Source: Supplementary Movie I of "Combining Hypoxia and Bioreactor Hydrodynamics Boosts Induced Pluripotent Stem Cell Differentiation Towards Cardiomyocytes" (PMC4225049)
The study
The authors grow murine iPSCs as floating three-dimensional aggregates in stirred tank or WAVE (rocking bag) bioreactors, and test how dissolved oxygen and the type of agitation affect differentiation into cardiomyocytes. The line, αPIG-iPS, carries eGFP and a puromycin resistance gene under the cardiac α-MHC promoter.

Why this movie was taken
It shows live aggregates from a WAVE culture (4 % oxygen tension, differentiation medium with serum and ascorbic acid) at day 9 of differentiation, the day on which puromycin selection begins. Single panel, greyscale transmitted light; no fluorescence is seen in the first and last frames, so eGFP cannot be read here. The large dark rounded bodies are the cell aggregates. Stated magnification 200X; no scale bar or clock is visible in those frames, and frame interval and duration are not stated. Some of the 325 frames are repeats.

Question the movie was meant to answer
Do aggregates at this stage show contractile activity, and if so, in how many and where?

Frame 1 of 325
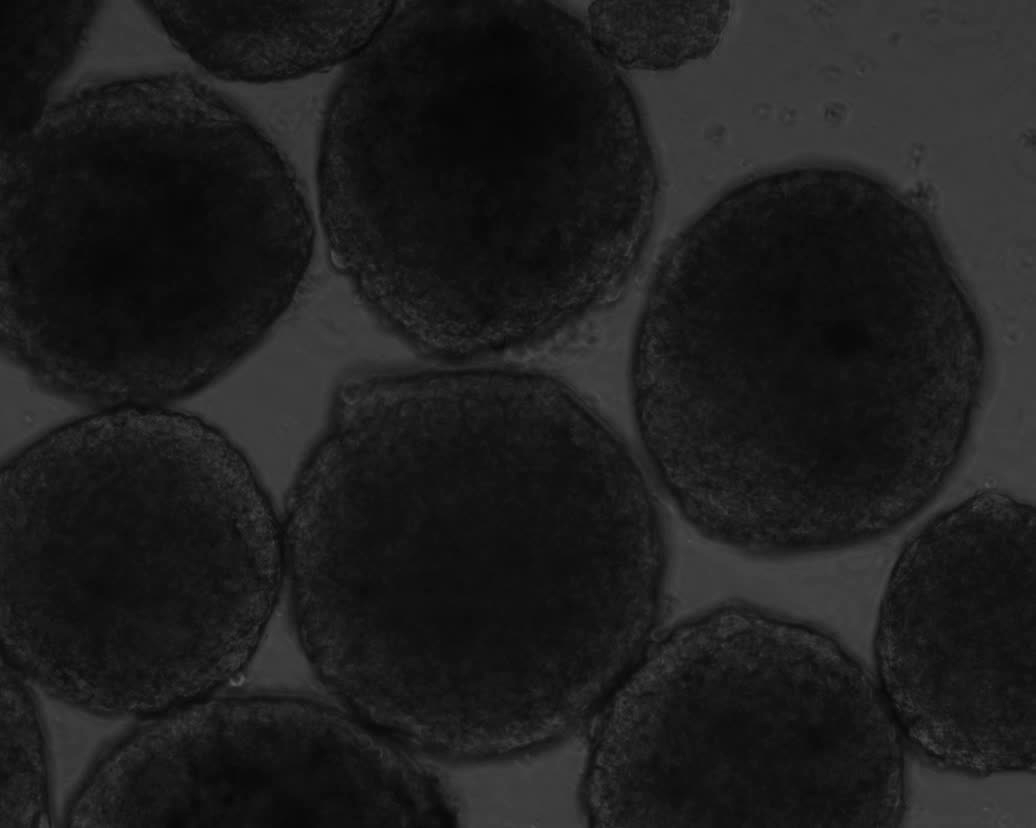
These day 9 aggregates are multicellular spheroids of murine iPSC descendants, probably a mixture of cardiomyocytes, other differentiated lineages and some remaining undifferentiated cells, since puromycin is only now about to remove cells that do not express α-MHC. In other mouse pluripotent cultures, cardiomyocytes pace themselves: beating depends on L-type calcium channels and the sodium-calcium exchanger, with calcium release from internal stores adjusting the rate (PMC6042741). Calcium drives actin and myosin to shorten the sarcomeres, and gap junctions carry the excitation to neighbouring cells, so a connected patch twitches as one. Adhesion between cells would pass that pull to the surrounding non-muscle tissue, and the movie asks which aggregates show such rhythmic deformation and where it begins.

In this first frame twelve aggregates, most of them cut off by the field edge, are compact and mostly rounded, with continuous borders and few loose cells around them, so the cells are cohering well after rocking culture. Their centres block the light because the tissue is thick; the darkness alone does not show a necrotic core. The thinner rims let through enough light to show cellular texture, and several aggregates touch, so a beating one could passively push its neighbour. A single frame cannot reveal contraction, and transmitted light does not identify the cardiomyocytes.

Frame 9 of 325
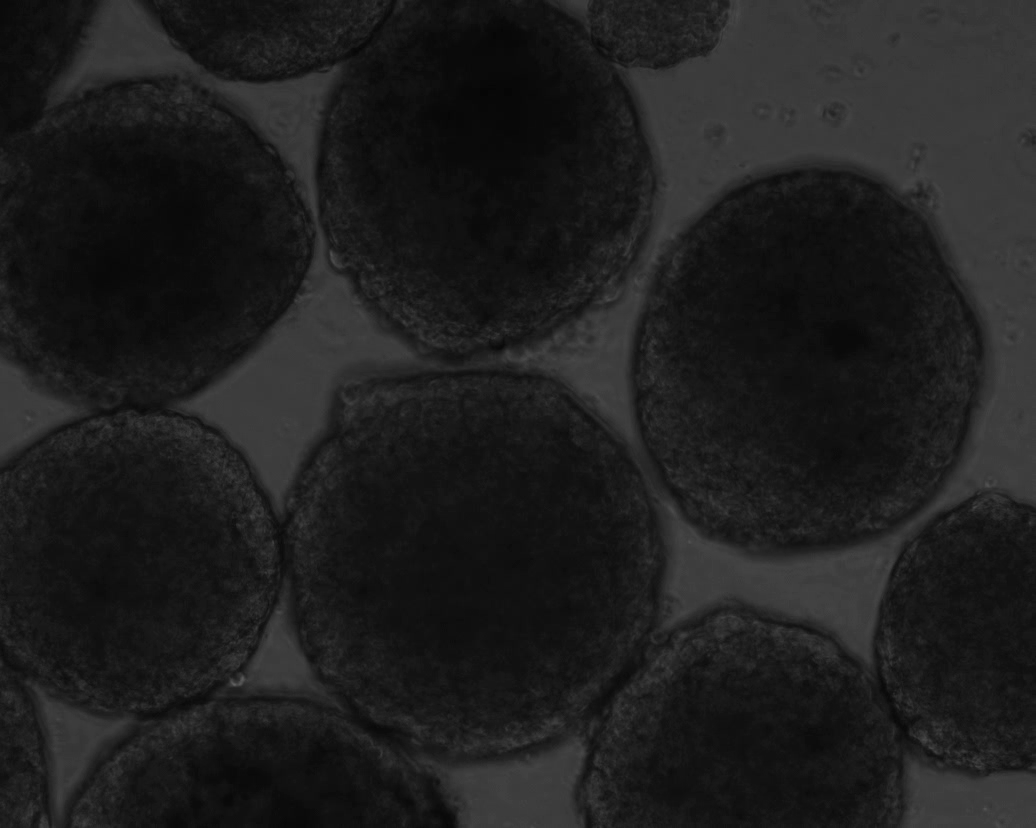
The upper-left aggregate, pressed between a neighbour in the field corner and a smaller spheroid that stays nearly still, is probably contracting, and so is the corner neighbour. Both leave their resting shape from about frame 3 and are still deformed or only partly recovered at the end. The pale cap of thinner tissue loses its sharp inner boundary, small bumps of surface cells appear along the flank facing open medium, and the flank below the tip is carried outward at mid-interval by about 1 % of the diameter. Deformation this fast and this local fits patches of coupled cardiomyocytes shortening and dragging attached surface cells, tilting some into a different focal plane. Drifting medium would shift the neighbours too, and most of these hold their places.

Two other aggregates start to move in the last frames: the small one cropped by the upper field edge draws its lower tissue inward, and the lower-right one shifts along its upper rim. None has yet returned to its starting shape, so rhythmic beating is not shown, and because the touching corner aggregate moves at the same moment, a push from it could account for part of the upper-left deformation. The large right and central aggregates show no contraction, which could simply mean they are between beats.

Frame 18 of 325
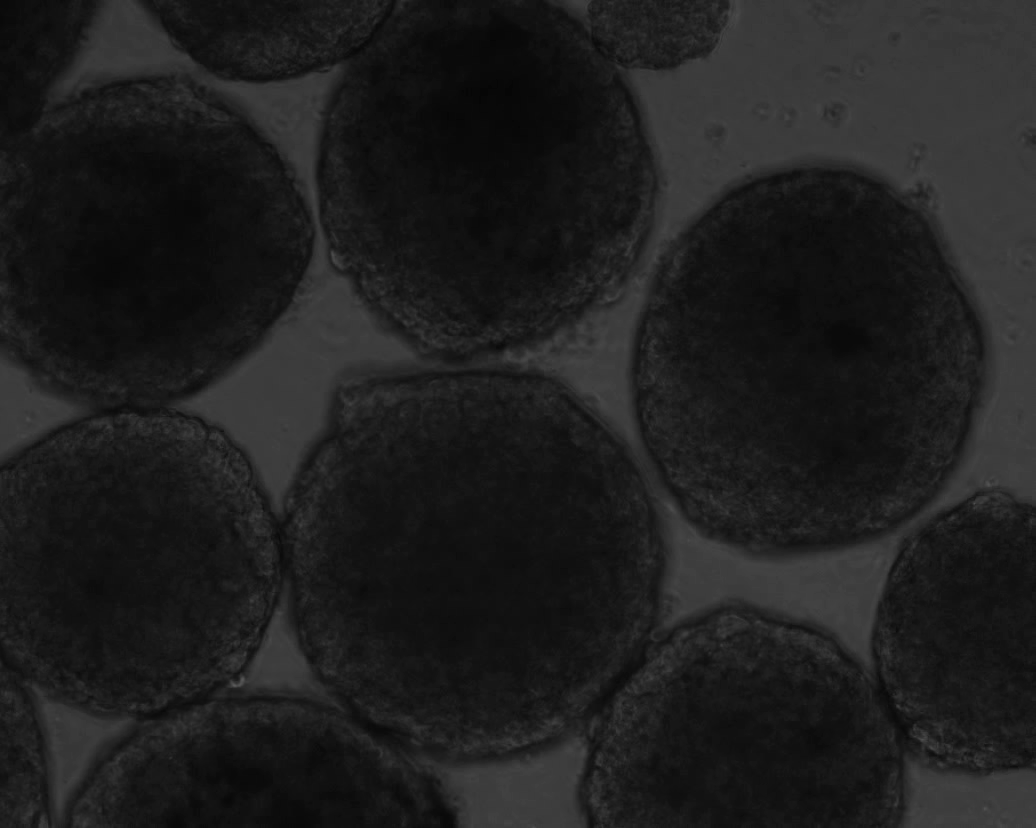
The upper-left aggregate is relaxing. Its pale cap regains a defined inner boundary partway through this interval and keeps it, as expected when sarcomeres lengthen and the attached tissue recoils elastically while calcium is cleared; a one-way roll or drift is less likely. It is still only one cycle, so a rhythm is not established.

Other aggregates contract at their own moments. The lower-right aggregate is displaced sideways between about frames 9 and 13 and settles back, and the small one at the upper field edge recovers more slowly. The central upper aggregate twitches at about frames 12 to 16: surface cells along its lower rim become more distinct, the thick core looks less dense there, and the tissue moves by up to about 1 % of its diameter while the outline changes less. From about frame 16 the small spheroid at the left develops a bumpier upper flank, so it too is probably active. These brief, local changes fit separate cardiomyocyte patches tugging on the rim, although slight tilting could contribute. The large right and central aggregates hold still, which argues against stage or medium movement.

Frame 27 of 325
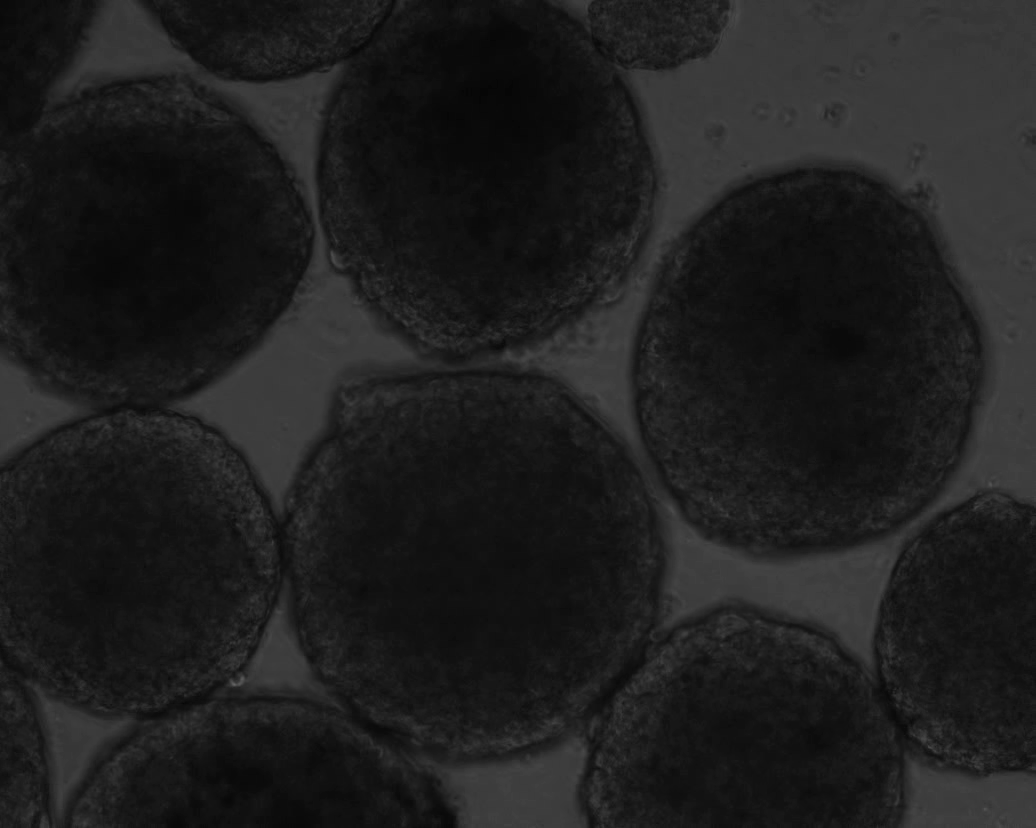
The small spheroid at the left is relaxing. The bumpy upper flank that appeared in the last interval smooths out by about midway through this one and stays smooth, while its outline and contacts barely shift. Surface cells that were pulled up and then settle back fit a cardiomyocyte patch near the rim releasing tension as calcium is pumped back into the sarcoplasmic reticulum. Its touching neighbours were quiet as it twitched, so a passive push is unlikely.

Two aggregates at opposite field edges give the clearest movement here. The far-right one, cropped by the edge, is displaced at about frames 18 to 22, and the fragment in the lower-left corner pushes its free border outward at about frame 23; both then begin to settle back. In the last two frames the large right aggregate, still until now, starts to shift along its outer flank and lower rim, probably the onset of a contraction that has not yet peaked. The upper-left, central upper and central aggregates hold their shapes. Such staggered timing suits separate pacemaking in each aggregate, but no single one has yet repeated often enough to show a regular rhythm.

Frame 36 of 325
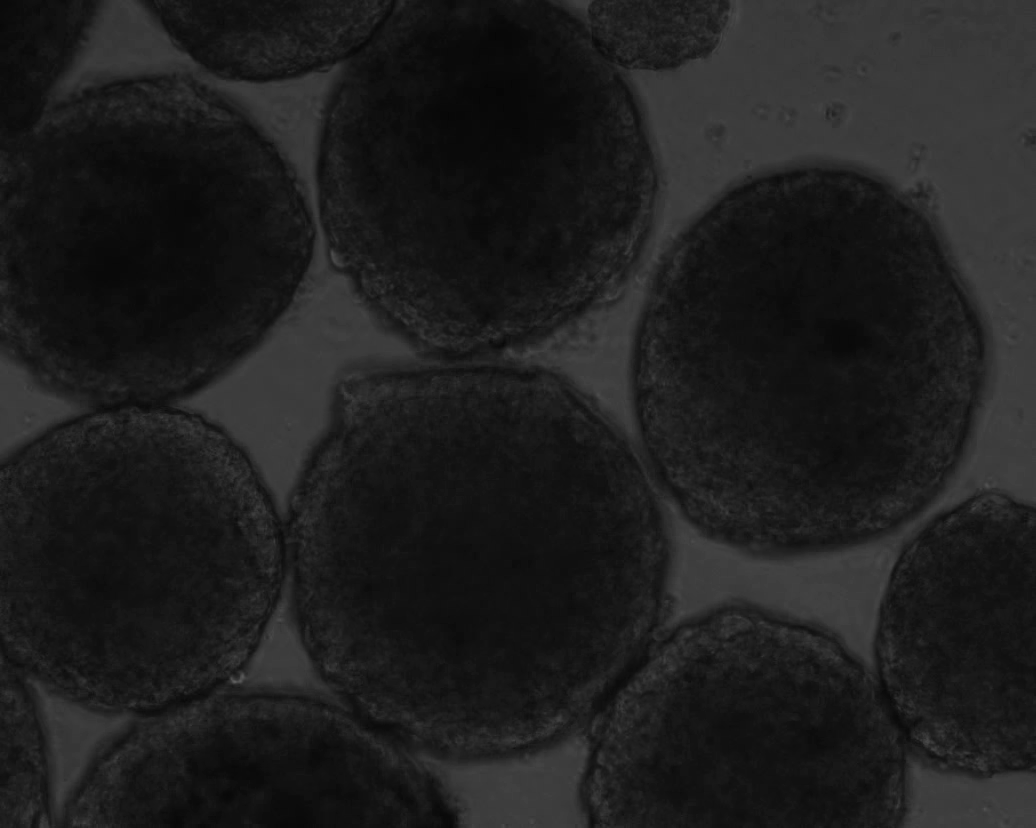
Two contractions follow each other here. First the large right aggregate completes one: at about frames 28 to 30 its lower border pushes outward by a little over 1 % of its diameter, its flank toward the central aggregate draws inward a moment later, and it then relaxes. Open medium borders most of it and its neighbours are quiet at the peak, so it is probably beating on its own. Shortening of a coupled cardiomyocyte patch would pull one side in and squeeze soft tissue out on another.

Then, from about frame 33, the large central aggregate abruptly rises a little toward the central upper aggregate and away from the small spheroid at its left. Its flattened upper border lifts, and the cell texture along its rim changes. Such a fast onset after a pause is too quick for growth or cell migration. Where this second force arises is unclear: the aggregate below widens and rises at the same moment, and the small left and lower-right neighbours are carried along, the left one almost as far. The central body could therefore be pushed through its contacts rather than, or as well as, beating itself. Debris in the open medium stays in place, which argues against stage movement, and the central body has not yet recoiled.

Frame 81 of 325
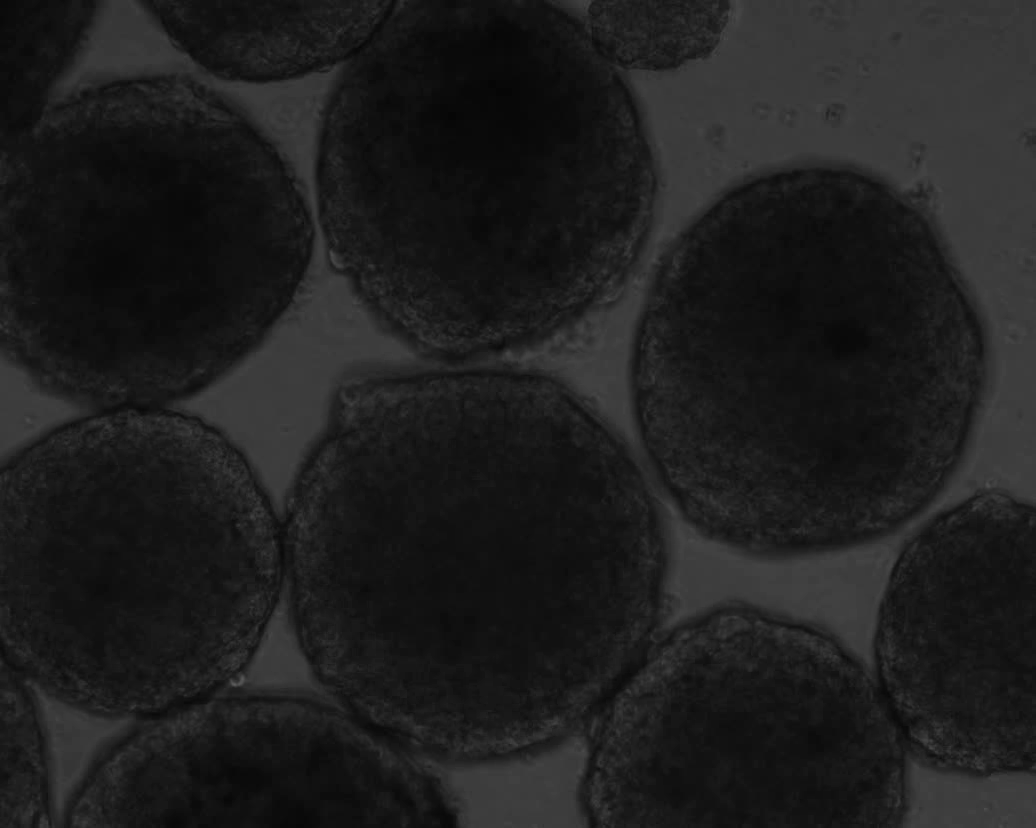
The large central aggregate relaxes within about seven frames, supplying the recoil. Its flattened upper border settles away from the central upper aggregate, lifts again at about frames 72 to 76, some 38 frames after the first beat, and is lower once more at the end. Reversible displacement of this kind fits repeated shortening of coupled cardiomyocytes followed by elastic recoil as calcium is cleared. The aggregate below peaks with it both times and the small left spheroid is dragged along, so which member generates the force is unresolved.

The other aggregates beat at different moments. The one cropped by the upper field edge near the corner strikes hardest, its free border pushing out at about frame 49 and settling back over some ten frames; it nudges the central upper aggregate, which then twitches separately near frame 57. The large right aggregate repeats its outward push at about frame 63, 35 frames after its last, and the lower-left corner fragment at about frame 54. The small left spheroid twitches near frame 56 while the central one is still, so it has activity of its own. Different intervals and phases fit a separate pacemaker in each aggregate. Sizes, contacts and continuous rims are unchanged, with no fusion or shedding, so cell adhesion withstands the movement.

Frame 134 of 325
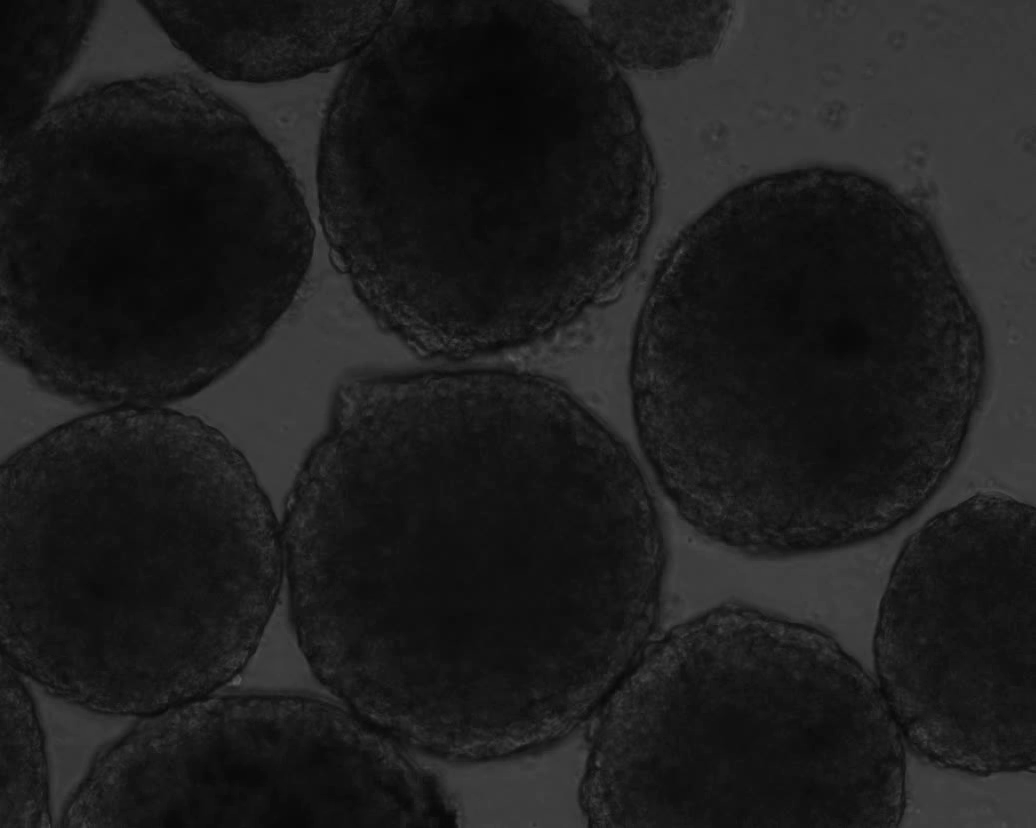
All twelve aggregates beat at least once in this stretch, each to its own timetable, and none fuses, splits or sheds noticeable numbers of cells. The large right aggregate pushes its lower border out at about frames 97 and 131, keeping its 35-frame interval, while the central upper aggregate twitches near frames 96 and 133, about 37 to 39 frames apart. A rhythm this regular in an aggregate bordered mostly by open medium fits an intrinsic cardiomyocyte pacemaker.

The linked central group begins to come apart into separate sources. The small left spheroid moves first, near frame 110, and the central aggregate follows near frame 113, while the one below, which had moved with it before, barely shifts. The central aggregate therefore probably contracts without being lifted from below, although contact on its left may still contribute.

The slow sharpening of the rims is not contraction. It develops gradually across many aggregates, so the focal plane has probably shifted; it now resolves a lumpy outer layer of rounded cells, including one protruding from the central upper aggregate's left flank, whose lineage cannot be read. The beats last only some six to ten frames and reverse, which sets them apart from this drift. Cell-cell adhesion holds through repeated small loads with no detectable lasting deformation.

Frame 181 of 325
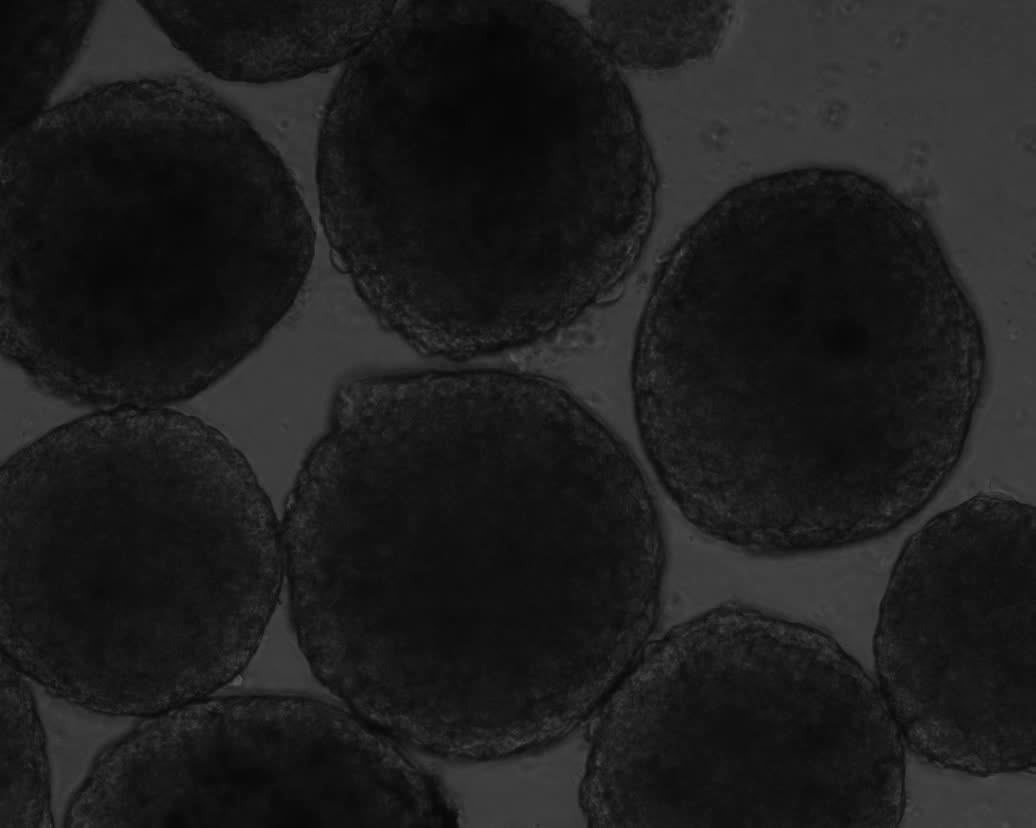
The aggregate below the central one now shows its own contractions. Near frames 136 and 176 its upper border lifts strongly and the central and small left aggregates are carried upward with it. Near frame 158 the central aggregate instead shifts sideways, away from the small left spheroid, while the one below barely moves. The central body thus has two kinds of movement: being lifted by its lower neighbour, and its own beat, about 45 frames after the one near frame 113.

The large right aggregate contracts and relaxes once in full, at about frames 165 to 172. Its lower border pushes outward, its upper outer flank flattens, and both recover. This is 35 frames after its previous beat, and refocusing would not change one outline alone. Brief shortening of a coupled cardiomyocyte patch would squeeze the soft tissue around it, which then recoils as calcium is cleared; where that patch lies cannot be read.

The upper-left aggregate contracts near frame 139 and again near frame 180, ending the interval with its pale cap rounder and less sharply bounded. Its corner neighbour keeps a shorter interval, about 33 frames, and deforms near frame 171 with only a small nudge to the upper-left one, so these touching bodies are not locked together. Sizes, contacts and continuous rims are unchanged.

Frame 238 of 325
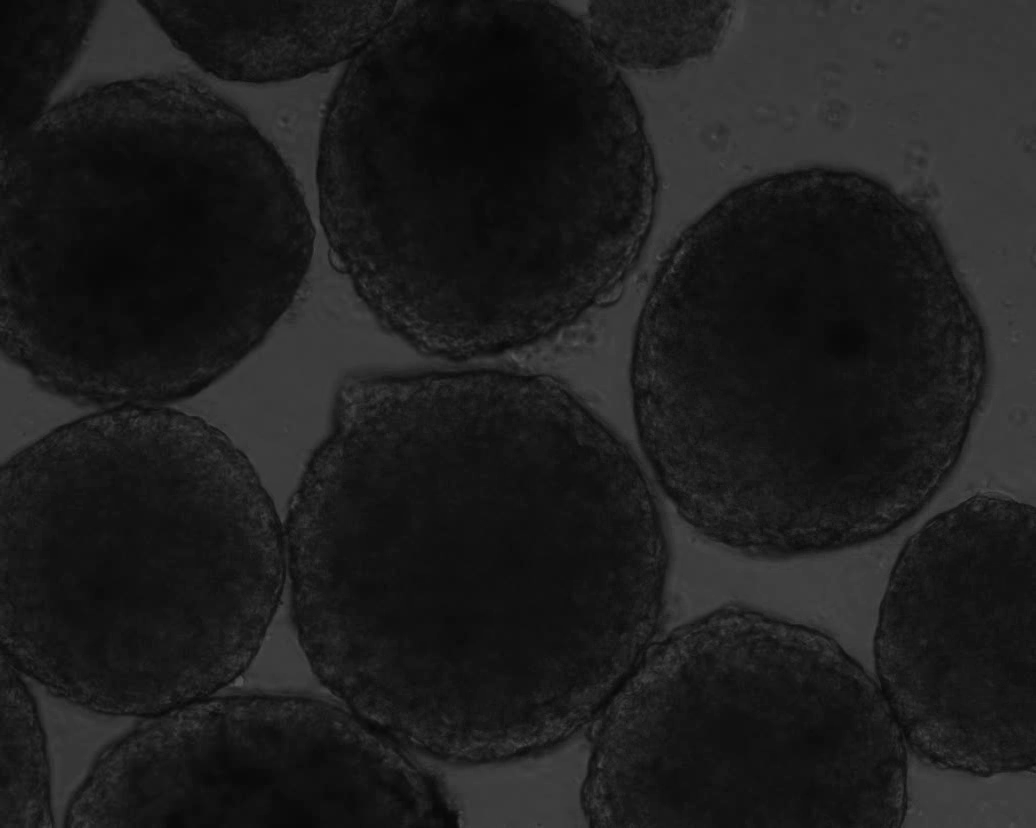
The aggregates keep contracting and recoiling without lasting change, and this frame catches two of them in mid-beat. The large central aggregate and the small left spheroid are displaced toward the large right one by about 1 % of a diameter, because the central beat has just peaked. It follows central beats near frames 158 and 197 at intervals of about 40 frames. In between, near frame 213, the aggregate below lifts the central one, as it did near frame 176, so the two sources stay distinguishable.

The large right aggregate pushes its lower border out at about frames 200 and 235, straightening its upper outer flank each time and recovering fully after the first; at this frame the second is just ending. An interval of 34 to 35 frames, held throughout the movie so far, fits a stable pacemaker in a coupled cardiomyocyte patch, and the push reaches much the same extent at each beat.

The upper-left aggregate has recovered its bounded pale cap and more pointed inner flank, so its contraction near frame 180 also reversed. It then makes no clear beat of its own for the rest of the interval, only a nudge near frame 207 when its corner neighbour contracts. The surface cell protruding from the central upper aggregate is still attached, and sizes, contacts and rims persist.

